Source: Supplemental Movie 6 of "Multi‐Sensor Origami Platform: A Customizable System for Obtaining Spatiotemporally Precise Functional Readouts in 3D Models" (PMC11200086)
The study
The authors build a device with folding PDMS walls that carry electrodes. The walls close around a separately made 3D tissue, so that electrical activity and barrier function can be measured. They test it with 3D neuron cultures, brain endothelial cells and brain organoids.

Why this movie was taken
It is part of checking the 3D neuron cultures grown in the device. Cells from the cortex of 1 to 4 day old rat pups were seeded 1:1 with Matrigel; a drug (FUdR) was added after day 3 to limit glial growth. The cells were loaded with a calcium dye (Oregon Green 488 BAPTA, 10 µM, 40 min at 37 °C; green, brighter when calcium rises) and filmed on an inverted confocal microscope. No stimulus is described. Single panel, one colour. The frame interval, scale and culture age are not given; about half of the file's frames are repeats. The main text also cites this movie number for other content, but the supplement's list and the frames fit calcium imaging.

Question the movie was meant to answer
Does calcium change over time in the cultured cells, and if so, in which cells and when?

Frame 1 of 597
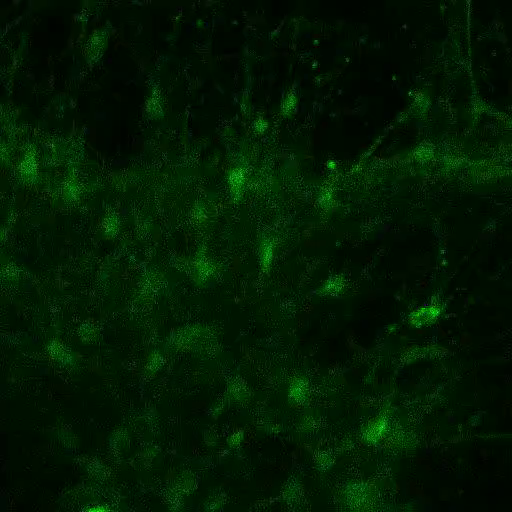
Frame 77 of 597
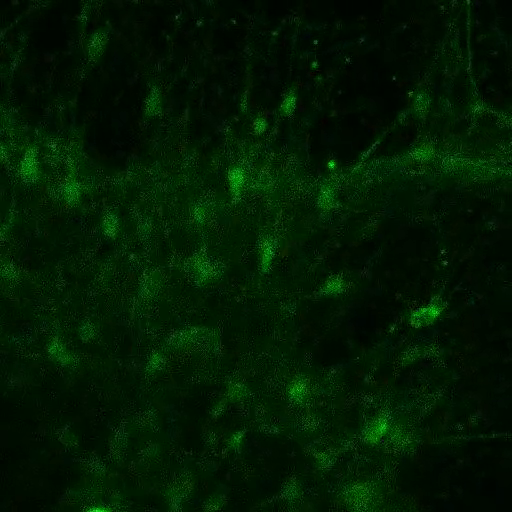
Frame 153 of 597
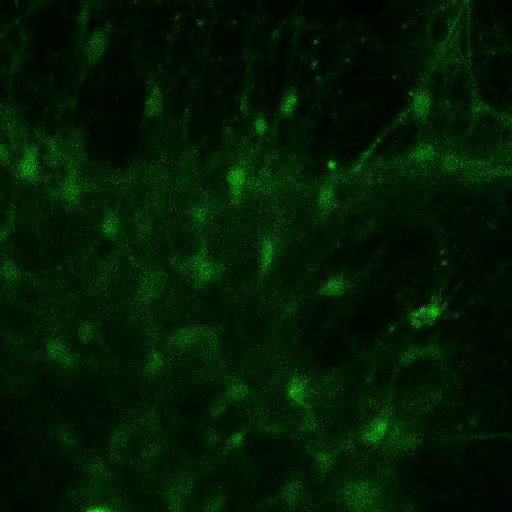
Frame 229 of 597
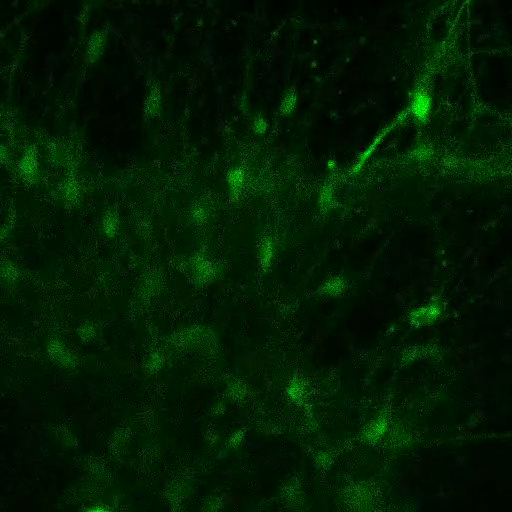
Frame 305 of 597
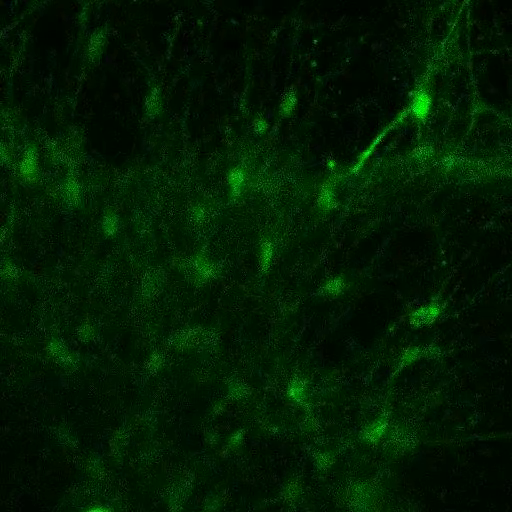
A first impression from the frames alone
Slow rise passes in order through one cell: outer process, then soma, then long neurite. Seen: the outer process brightens first (from about frame 100, nearly finished by 165). The soma reaches half its rise near 185 and the neurite near 202-204. The signal peaks around 260 and then falls very slowly. The neurite's contrast roughly quadruples with little change in thickness. Known: action-potential calcium reaches a whole neuron in milliseconds and clears in about a second, so one burst cannot explain this. Inference: a slow store-fed intracellular wave, progressive loss of calcium control (for example from light damage), or a focal plane sweeping along a tilted cell. The frame interval is unknown, so no speed can be given.

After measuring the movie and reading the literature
Slow calcium-dye rise crosses one cultured cell
In an unstimulated rat cortical culture, one cell of nine slowly brightening ones showed a calcium-dye rise that began in its outer processes, then reached the cell body, then the long neurite, over tens of seconds; its slowness rules out a single burst of firing, but the movie cannot tell what caused it and a small focus contribution is not excluded.

What could not be tested comes first: there is no z-stack, reference dye, viability marker or drug in this movie, so neither cause nor mechanism is tested, and a focus contribution cannot be fully excluded.

What is seen: in an unstimulated rat cortical culture one cell brightens slowly and in order. The far outer process reaches half its rise near frame 135, the soma near 182-185, the neurite near 198-204. A synthetic simultaneous rise, with this cell's shape and real noise, gives 182-186 everywhere, so the delays are not made by the method. The soma goes from 57 to 223 and falls to about 178. The order is strong early and mostly gone by 80 % of the rise; within the neurite it is almost simultaneous. This is graded recruitment, not a sharp wave.

How many: the full order appears in 1 of 9 rising cells. A second large cell has processes leading its soma at half-rise at five of five points, but only three of five at 20 %. The other seven cannot be judged.

The first reader thought no speed could be given. Supplementary S14 shows this field at 0, 100 and 200 s with a scale bar, and S15 a 300 s axis. The inferred calibration, 0.5 s and 0.34 um, gives roughly 1-3 um/s.

Focus: nearby arch and fibre stay steady and the outer process stays bright as the neurite brightens. Against this, the neurite narrows by a median 8 % (range 0.78-1.04 over nine sites), the soma's apparent area shrinks, a dot fades, and the outer process begins almost invisible. I put a mainly focal cause at about 18 %.

A single burst of action potentials is excluded by delays of 10-25 s and a 47 s rise. I favour partial loss of calcium control in a dye-loaded, illuminated cell, at about 50 %; a glial event, store-fed wave or sustained depolarisation remain open.

The paper displays this cell's brightening (S14) and outlines it (S15b), but plots only small transients and writes of electrical activity. Nearest printed result opened: slow neurite-soma-neurite waves at 0.7 um/s in TMRM-loaded rat neurons, which did not track calcium. Process-to-soma spread is known in astrocytes; calcium dyes can themselves cause slow events.

Verdict: the ordered rise is real as a measurement in one cell; a new case of a known kind, cause unproven.

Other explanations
1. Focal plane or gel sweeping along a tilted cell (about 18 %). For: order follows position; outer process starts near background (flank-subtracted 2-9); neurite narrows about 8 % median, up to 22 % at one site; soma area falls; one dot fades. Against: contrast rises about fourfold where width changes little (0.92-1.04 at six of nine sites or more); neighbouring arch and fibre steady; outer process stays bright while the neurite brightens.
2. Physiological slow glial event, processes first (about 15 %). For: GFAP-positive cells in the paper's cultures, process-to-soma order in astrocytes. Against: minutes-long, incomplete recovery, long thin neurite.
3. Store-fed regenerative wave (about 10 %). For: order. Against: no front, finish times converge. Passive spread from a distal source would fit as well (inference).
4. Single action-potential burst: rejected on timing. Sustained depolarisation with gradual entry is not excluded (about 7 %).
5. Unequal dye saturation: could shift half-times; does not easily give the 102-168 spread at 10 %.

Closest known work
Nearest opened: PMC3587568. Cultured rat hippocampal neurons with TMRM: slow waves neurite-soma-neurite at 0.7 um/s; separately a Fluo-3 calcium rise before apoptosis. Same: order, similar speed, dye-loaded culture. Differs: waves are TMRM and did not track calcium. Left as new: the order in a calcium dye, in one cell, without TMRM.
PMC11089000 (opened): astrocytes in vivo, processes to soma over seconds. Differs: physiological, no long neurite.
PMC2835761 (opened): BAPTA-based dyes induce 10-100 s calcium spikes in SCN neurons. Differs: transient; spread not described in passages read.
PMC4547083 (opened): cortical neurons under NMDA; dendrite and soma calcium rises similar, ATP falls faster in dendrites. Counts against dendrite-first calcium as a general rule.
PMC9795003 (abstract only): depolarisation calcium faster in dendrites. PMC6946540 (abstract only): blue light acts on rat cortical cultures through medium.
Memory lead only: dendrite-first calcium deregulation in NMDA-treated slices (Shuttleworth/Connor); not found in searches.

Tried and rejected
Drift (at most 0.25 px). Global gain (mean +13 %). Method bias (synthetic simultaneous rise gives no delay). Frame repeats. Soma glow: flank subtraction keeps the order, with noisier shifts near the soma. Constant neurite width, which my first draft claimed from one site, was rejected: median narrowing 8 %. Inward spread in the side branch: not found. Order in seven smaller cells: unusable. Network synchrony: none in the six cells inspected. Ten literature searches.

